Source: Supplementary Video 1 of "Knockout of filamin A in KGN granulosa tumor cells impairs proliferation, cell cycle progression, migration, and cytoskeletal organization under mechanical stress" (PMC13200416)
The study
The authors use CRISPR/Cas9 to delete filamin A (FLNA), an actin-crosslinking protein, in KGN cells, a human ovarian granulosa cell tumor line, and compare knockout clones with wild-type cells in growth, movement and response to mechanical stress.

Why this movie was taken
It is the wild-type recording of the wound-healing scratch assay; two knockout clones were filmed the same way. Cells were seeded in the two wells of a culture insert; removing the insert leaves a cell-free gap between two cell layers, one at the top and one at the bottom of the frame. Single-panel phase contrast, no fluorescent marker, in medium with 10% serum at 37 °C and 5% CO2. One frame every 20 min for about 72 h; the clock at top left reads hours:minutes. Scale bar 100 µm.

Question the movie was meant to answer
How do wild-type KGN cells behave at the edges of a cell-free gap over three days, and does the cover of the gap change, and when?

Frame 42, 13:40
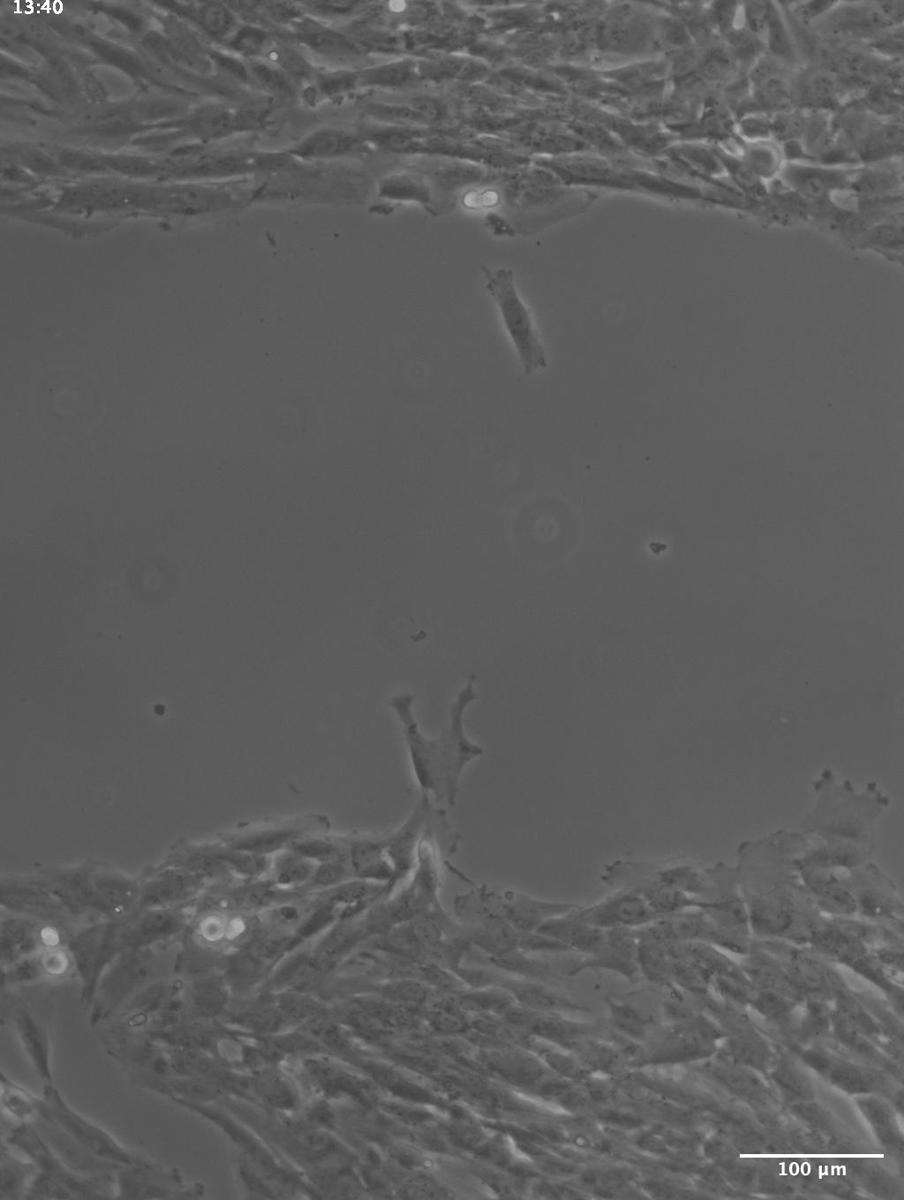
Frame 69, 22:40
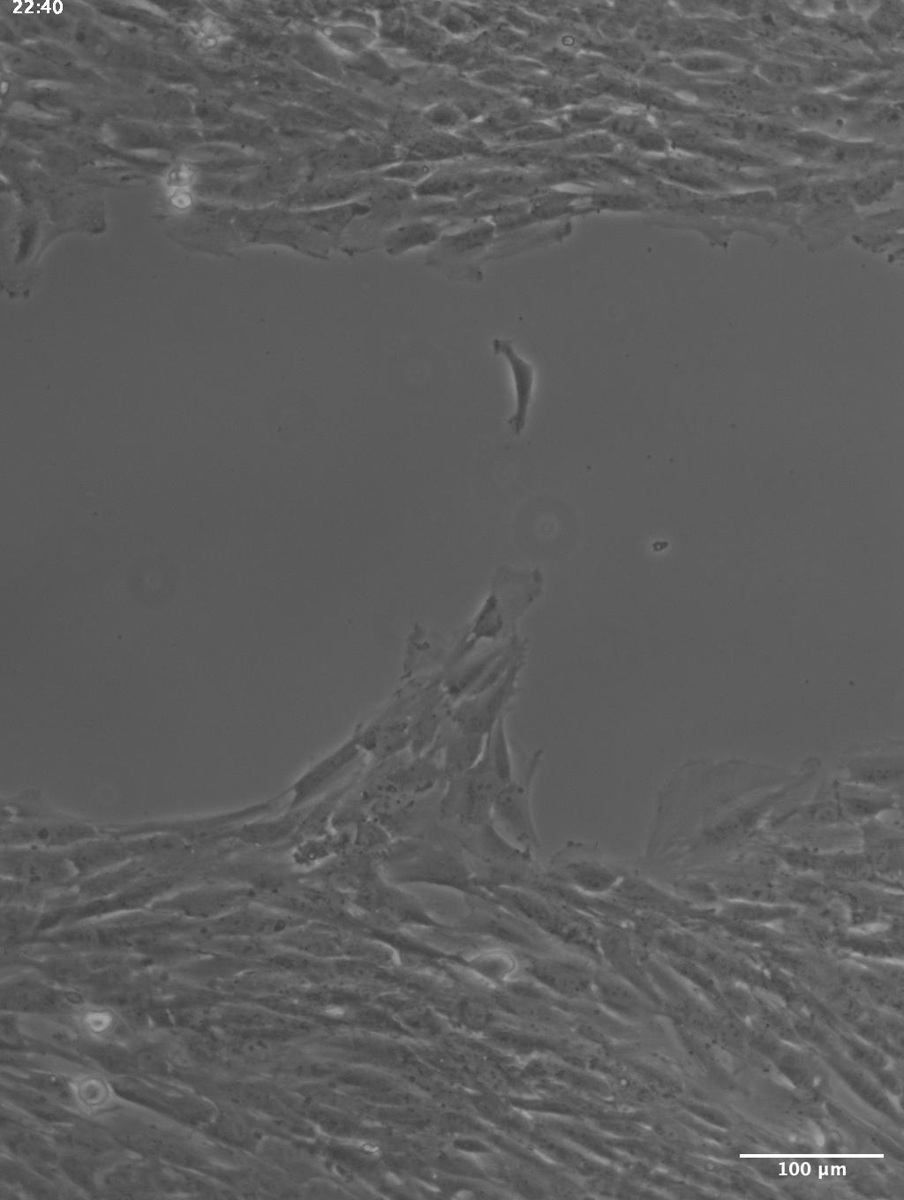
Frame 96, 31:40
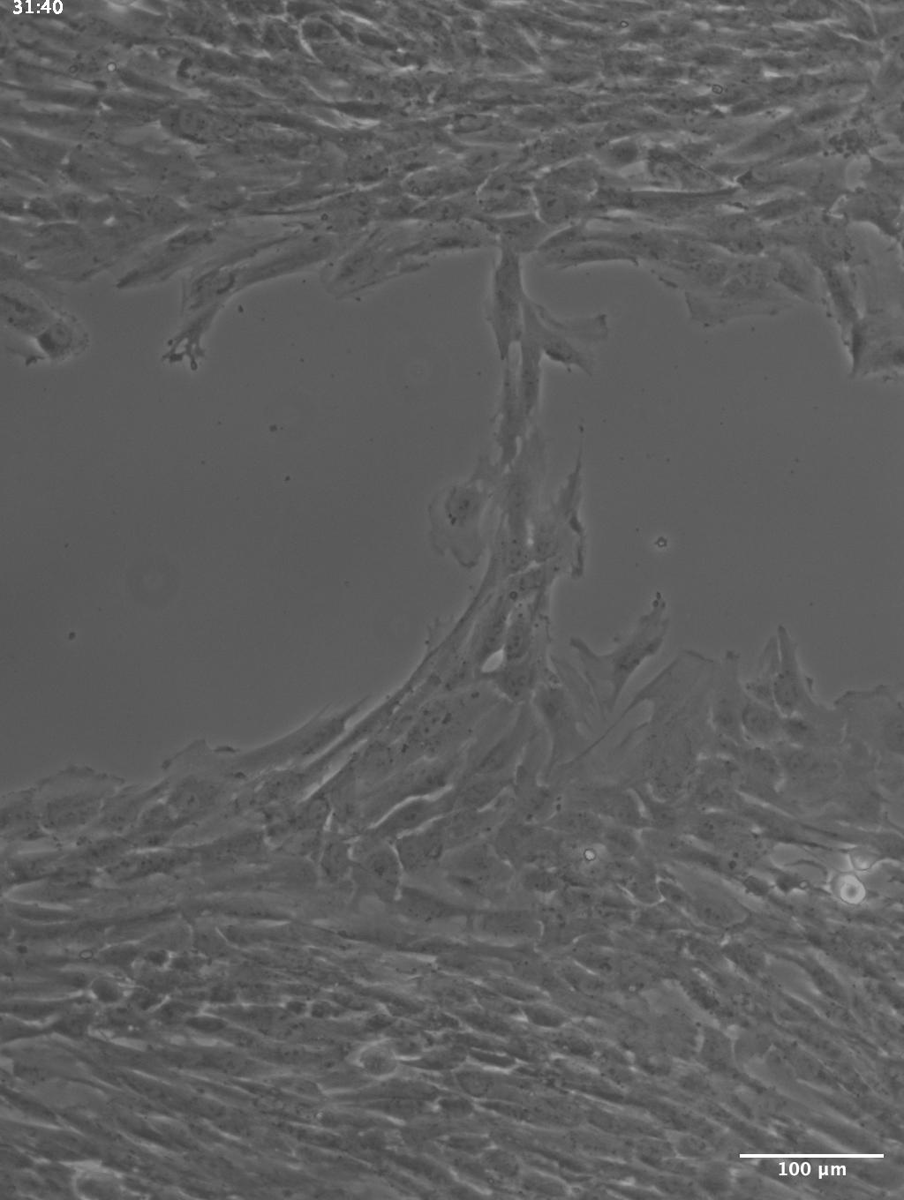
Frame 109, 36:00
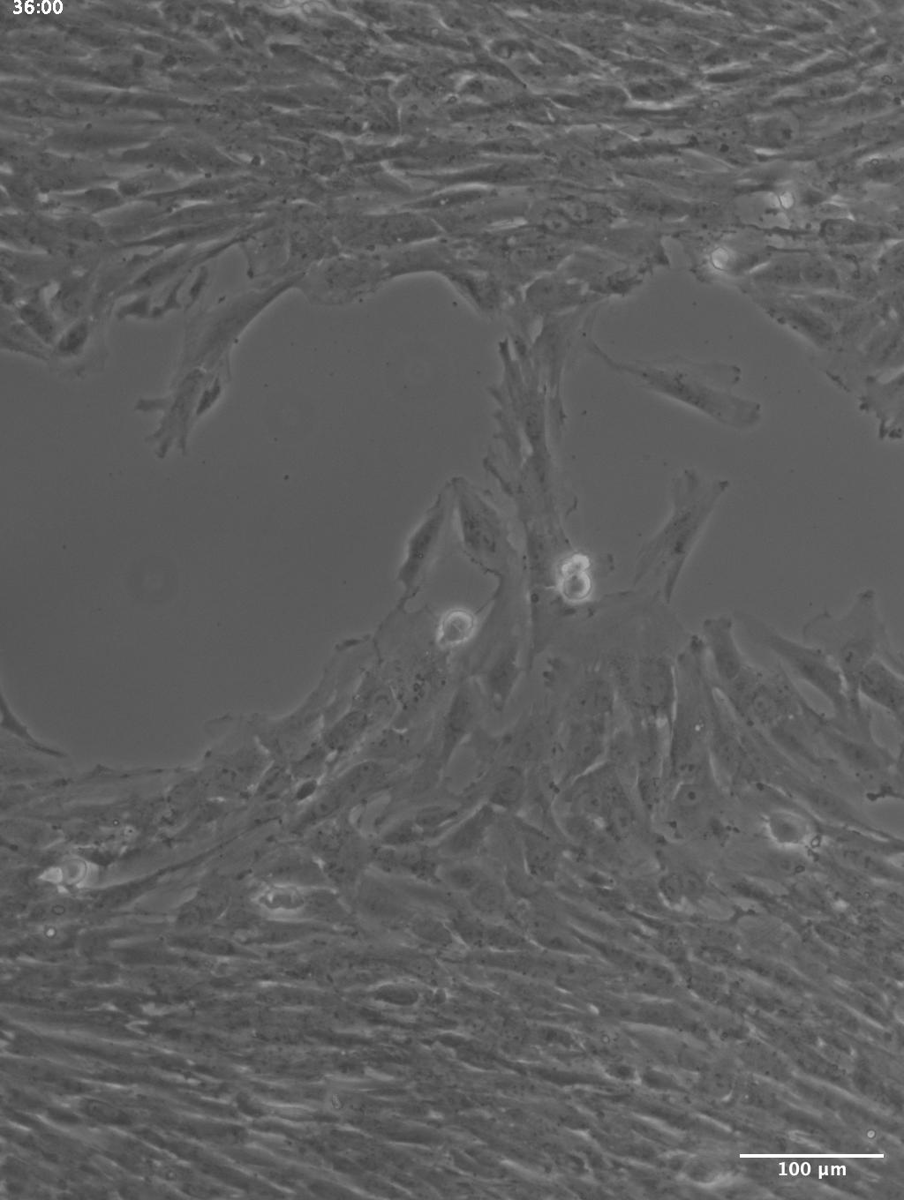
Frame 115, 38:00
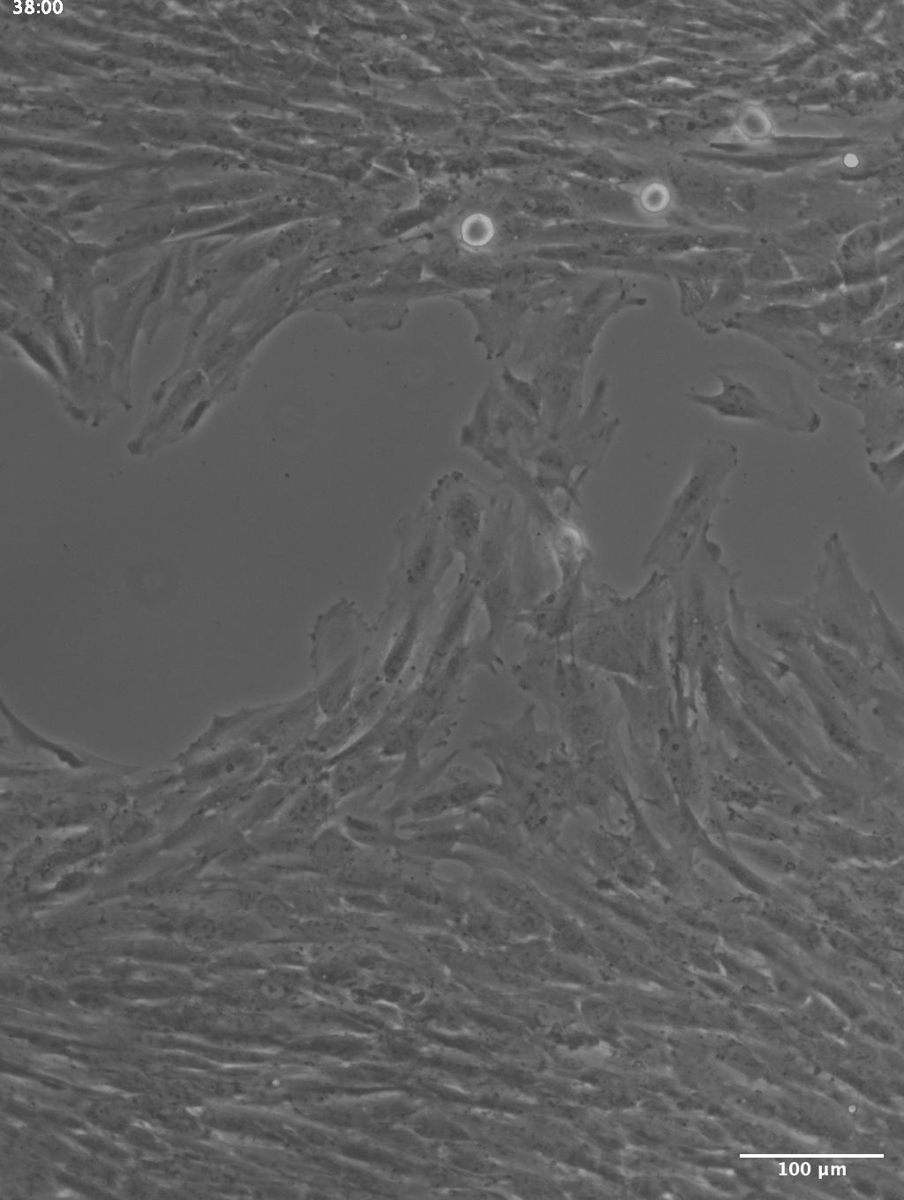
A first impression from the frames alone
The upper border wakes up at several sites within a few hours, before the bridge touches it. At 20:20 the border is still nearly straight. By 24:20-26:20 pointed protrusions appear near both ends and in the middle, although the lower wedge links to the upper strand only at about 29:20. Pulling by the finished bridge therefore cannot have started this activation. A tissue-wide threshold is more likely, such as density reached after internal holes fill, decay of insert-imposed alignment, or accumulated matrix or growth factors. This refines the earlier link between bridging and the end of the delay.

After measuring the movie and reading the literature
One slow wound edge speeds up before bridging
In the only normal-cell gap movie, the slow upper edge advanced faster in 10 of 12 stretches after about 20 hours and grew more protrusions after about 24 hours, before the bridge from the other side reached it, but it had been partly active since about 7 hours and what triggered the change is untested.

The cause of this change cannot be tested from these movies: there is one wild-type field, no nuclear marker and no force or signal readout, and the one local test that could be run on edge-cell order failed in the border concerned.

What is seen is modest. After the insert comes off, the lower wild-type border moves within 2-4 h. The upper one, a straight row of spindle cells along the edge, hardly advances at first. It then moved faster in 10 of 12 sectors at 20:20-28:40 than in the ten hours before, and clearly so (doubled and at least 2 um/h) in 7 of 12. The wedge joined the upper strand only at 28:40-30:00, and neither timing nor gain in speed depended on distance from that site. So the finished bridge did not start it, as the first reader said.

The rest of the observation needs correcting. The border was not asleep: protrusions were present from 7-8 h, a leader left from the middle by 13:00, and the left end was active by 17:40. Median speed rose in steps, 0.48, 1.37, 3.28, 5.38 um/h, and a smooth exponential fits as well as a switch. The clear rise in protrusion number comes at 24-28 h. Sector breaks span 4-28 h. A common, sharp onset, and hence a threshold, is not shown. A lone cell also touched the border again from 20:20, too late for the earlier activity.

Of the proposed triggers, loss of alignment across the layer is not supported, since order stayed level to 28 h. Hole filling ended at about 16 h, in the right order, but bare area did not track early speed across six borders. A shared soluble factor would have to spare the lower border in the same dish.

My reading, inferred, is local release of edge-parallel cells site by site while the layer fills. KO32 lower, without a bridge, behaves similarly, but it is 1 of 4 knockout borders. KO33 upper contradicts the reading, and local order predicted advance at a given time in only 2 of 6 borders.

Fig. 5 plots pooled closure, steeper after 20 h, without separating borders. Leaders appearing at several sites after a quiet phase are known in epithelia within an hour. What is left is the slow timing in a single border: an ordinary result until replicate fields with labelled nuclei are filmed.

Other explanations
1. Finished bridge as starter: about 5%. Contact 28:40-30:00 follows the speed-up; 10 of 12 sectors were faster before it. Later help not tested.
2. Lone-cell contact from 20:20: coincides with the break, about 10%. Against: median speed had already risen from 0.48 to 1.37 um/h before it, and the left end, about 350 um away, was active from 16:20-17:40.
3. Hole filling or density: about 30%. Bare area within 100 um fell from about 0.05 to 0.01 by about 16 h, before the break. Against as a general rule: WT lower moved at 5-8 um/h by 4-8 h with 0.03 bare; early bare area did not track early speed across six borders (rho 0.14, p 0.79). Density itself was not counted.
4. Loss of insert-imposed alignment across the layer: not supported; order within 100 um stayed 0.27-0.37 from 4 to 28 h and fell only after about 34 h.
5. Soluble or matrix factor at a common time: weak, about 10%. WT lower in the same dish began at 2-4 h; knockout breaks were 8.5, 17.5, 20 and 22.5 h, three of four being slow-downs.
6. Smooth acceleration without any threshold: fits as well as a switch (BIC 183 v 181) and is compatible with 3 and with local release.

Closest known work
Nearest: PMC6110746 (opened passages). Same: a quiet phase after confinement is lifted, then leaders at several sites without contact from across the gap. Differs: MDCK/HaCaT epithelium, 30-45 min, forces measured. Left as new: only the about 20-h timing in one border of one spindle-shaped granulosa tumour field.
PMC4725353 (opened passages): names latent then migratory phases; stratified cornea.
PMC5990758 (opened passages): speed depends on density and falls as density rises, opposite in sign to a density trigger; epithelial.
PMC4831833 (opened passages): edge speed depends on confining shape, maximum speed at 24 h; epithelial lines.
PMC4776176 (opened passages): endothelial leader number about constant over 16 h.
PMC12930786 (opened passages): KGN scratch assay, WT 22.9% closed at 24 h; pooled closure only.

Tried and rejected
First tracing script gave no output and was rerun at half resolution. First tracer let internal holes corrupt lower-edge means; replaced. The vertical trace still clips overhanging cells and wedges, so the WT lower break (23.5 h, but 7 h without the strand sectors) is not used. Protrusion counts disagreed between; a check traced this to frame-end protrusions being left out or kept, and both counts are given. Bright-cell counts as a measure of division discarded because contrast changes. WT versus KO comparison of onset is confounded by genotype with six borders.

